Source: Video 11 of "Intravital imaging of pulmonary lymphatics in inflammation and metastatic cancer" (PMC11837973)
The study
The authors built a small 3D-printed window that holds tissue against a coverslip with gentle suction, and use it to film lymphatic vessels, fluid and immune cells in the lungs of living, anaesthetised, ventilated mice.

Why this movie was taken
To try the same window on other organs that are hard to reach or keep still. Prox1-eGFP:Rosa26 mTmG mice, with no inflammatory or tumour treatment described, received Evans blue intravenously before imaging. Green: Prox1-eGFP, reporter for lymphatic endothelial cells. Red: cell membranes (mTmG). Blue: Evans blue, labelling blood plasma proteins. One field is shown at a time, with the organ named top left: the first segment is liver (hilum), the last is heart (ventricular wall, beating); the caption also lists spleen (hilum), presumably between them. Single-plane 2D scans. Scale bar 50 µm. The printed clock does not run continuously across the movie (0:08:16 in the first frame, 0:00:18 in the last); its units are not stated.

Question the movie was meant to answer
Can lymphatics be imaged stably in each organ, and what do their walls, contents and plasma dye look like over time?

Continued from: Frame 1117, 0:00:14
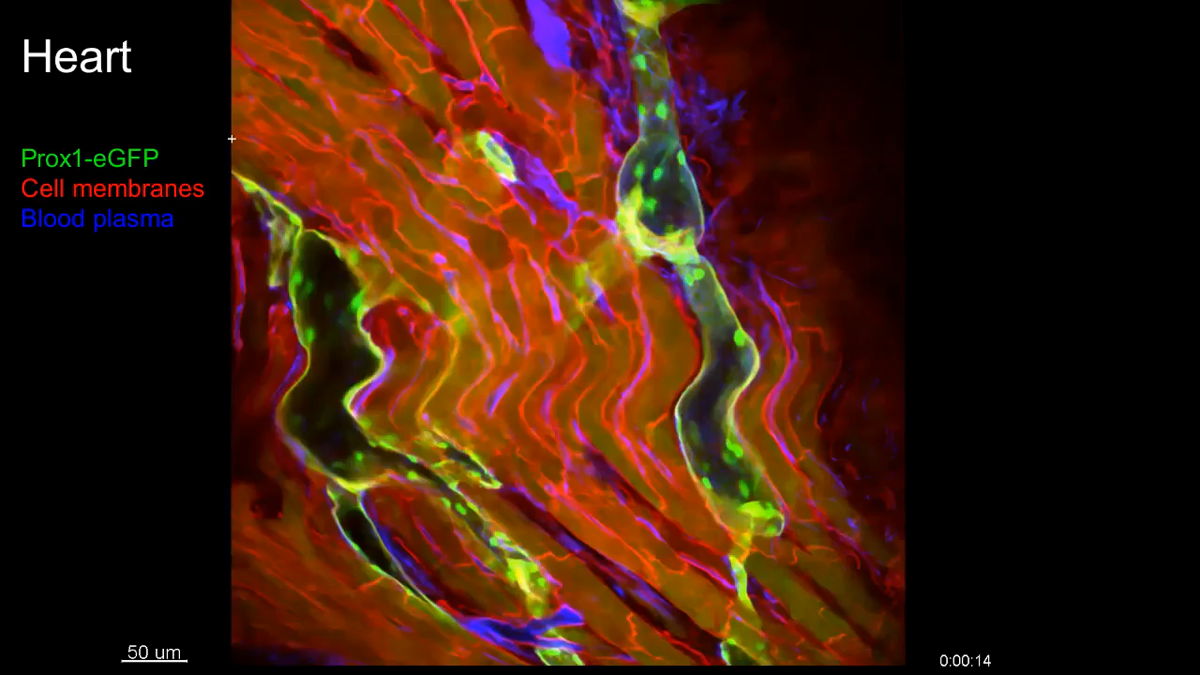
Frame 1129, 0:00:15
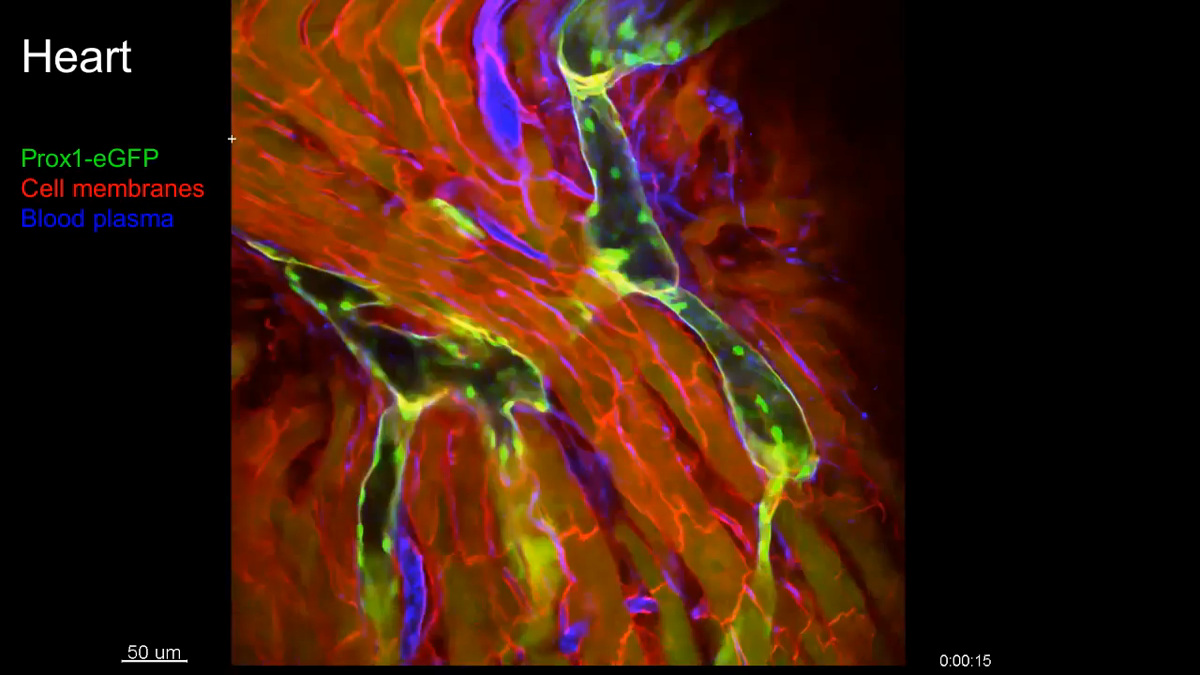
The ventricular wall goes from its broad-lymphatic arrangement toward the flattened one, but this time the irregular lymphatic is not visibly narrow. Its tissue island is thinned from roughly 35 to 20 µm, while the lumen beside it stays about 45–50 µm wide and its far end rejoins as a broad, nucleus-studded space. The bend has left the field ahead of the vessel, which by the ordering used at 0:00:10 places this image later after the bend than the slim states. The lumen has therefore probably begun to re-expand while the island is still thin, so this image is not evidence that squeezing was absent. Lumen and island recover at different rates, or the section cuts them differently; island flattening alone does not report lumen volume.

The right branch, fragmented in the broad state, now meets that far end through a funnel with a hazy lumen and Prox1-rich edges. This supports connection, perhaps guarded by a valve; the left mouth remains walled.

The beaded lymphatic's lower segment straightens and shortens by roughly 30 µm once the bend leaves it, supporting scan-related stretch. Its bulb again becomes a tube below the banded, probable valve. Empty lumens still hide any flow.

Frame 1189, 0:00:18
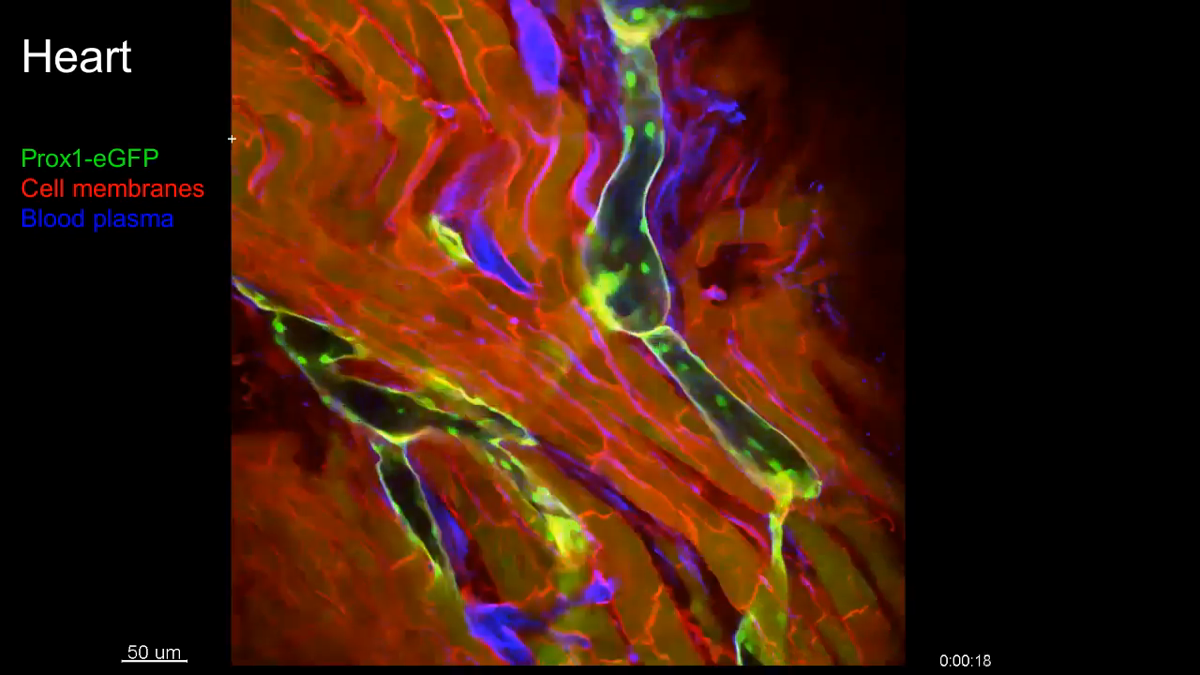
The ventricular wall goes through three flattening phases, returning to the broad arrangement between them, and the irregular lymphatic ends slim, about 25–30 µm wide beside a sliver of tissue island. If the bend marks one fast phase of each beat, the images order by delay after it. Just behind the bend the lumen is already much narrower than before it; it stays slim, with the island thinnest, while the bend lies farther ahead; and after the bend has left the field, first the lumen's far end and then the island recover, until both are broad. This fits brief muscular squeezing followed by slower re-expansion, and extends the ordering I gave at 0:00:09, which had only the flattening half. A shifting section still contributes.

The beaded lymphatic's lower segment narrows from about 45 to 35 µm at nearly unchanged length, while its bulb and narrow neck return, so any squeezing may be uneven.

The vessels repeatedly return with intact walls and weak plasma dye, so the window permits structural tracking of a beating heart, but not proof of lymph flow or valve opening.

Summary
Lymphatics return leaked plasma protein and immune cells from tissues, and the three organs show different contents and mechanics. In liver (0:08:16–0:11:28), Prox1-lined collectors stay distended and filled with Evans blue, consistent with protein-rich lymph from leaky sinusoids. No contraction wave appears. The large vessel's partition repeatedly shifts about 10 µm and returns, probably with tissue motion, and dye in that vessel rises by about a fifth, mostly late, while the upper collector stays constant.

In spleen (0:01:45–0:03:25), dye is faint, but leukocytes travel through the lumens in groups, consistently toward the splenic end of this plane, and slow markedly with time while walls hold still. A short column beside a Prox1-rich fold stays nearly in place.

In heart (0:00:00–0:00:18), beating muscle repeatedly carries the lymphatics between two arrangements. An irregular vessel alternates between about 50–60 and 25–30 µm wide, flattening with the neighbouring cardiomyocytes. Muscle squeezing probably contributes, mixed with scan distortion and changing section. A beaded vessel keeps its probable valves throughout.

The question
The movie answers partly. Vessels can be followed in every organ: liver walls keep their calibre from 0:08:16 to 0:11:28, apart from small shifts of section; spleen walls hold still from 0:01:45 to 0:03:25; heart vessels repeatedly return intact, as at 0:00:02, 0:00:10 and 0:00:18, but are not held still. Contents differ clearly: dye-filled, nearly cell-free lymph in liver, leukocytes with faint dye in spleen, weak dye and no trackable cells in heart. Flow is seen in spleen, where cells give its direction and slowing; in liver it is inferred from the late dye rise and rare drifting specks; in heart it is unseen. Valve opening and true pumping remain unanswered, because single planes shift and each heart image samples a different part of a beat.

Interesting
In the splenic vessel nearest the fat cells, every trackable leukocyte moves toward the spleen, at about 7 µm per clock count early and 3–4 later (0:01:45–0:03:25), though splenic lymph should leave the organ. Direction within the plane is secure; whether the vessel loops along the hilum or flow is reversed is not. Volume scans tracing the vessel to its node, with injected tracer, would tell.

Splenic leukocytes hold station beside a Prox1-rich fold (0:02:34–0:03:25) while others pass. A sheltered valve pocket or adhesion to endothelium could do this. The retention is fairly secure, its cause is not. Fast volume imaging with labelled lymphocytes and flow beads, with and without integrin or ICAM-1 blockade, would separate them.

Liver dye rises in one collector and not its neighbour (from about 0:10:35), so neighbouring collectors may receive lymph of changing protein content. Confidence is moderate, as a slight section change could contribute; calibrated fluorescent albumin followed from injection would test it. Likewise, within one heart field the beaded lymphatic holds more dye than the irregular one, so timing and display cannot explain that difference, though depth or overlying signal might.

Ordered by the bend, the irregular cardiac lymphatic narrows fast and re-expands more slowly, its lumen widening before the tissue island rounds (0:00:10, 0:00:15). This suggests that muscle squeezes pre-collectors. Confidence is low to moderate. ECG-gated volume imaging of lumen volume, with tracers in the lymph, would show whether lymph is displaced.

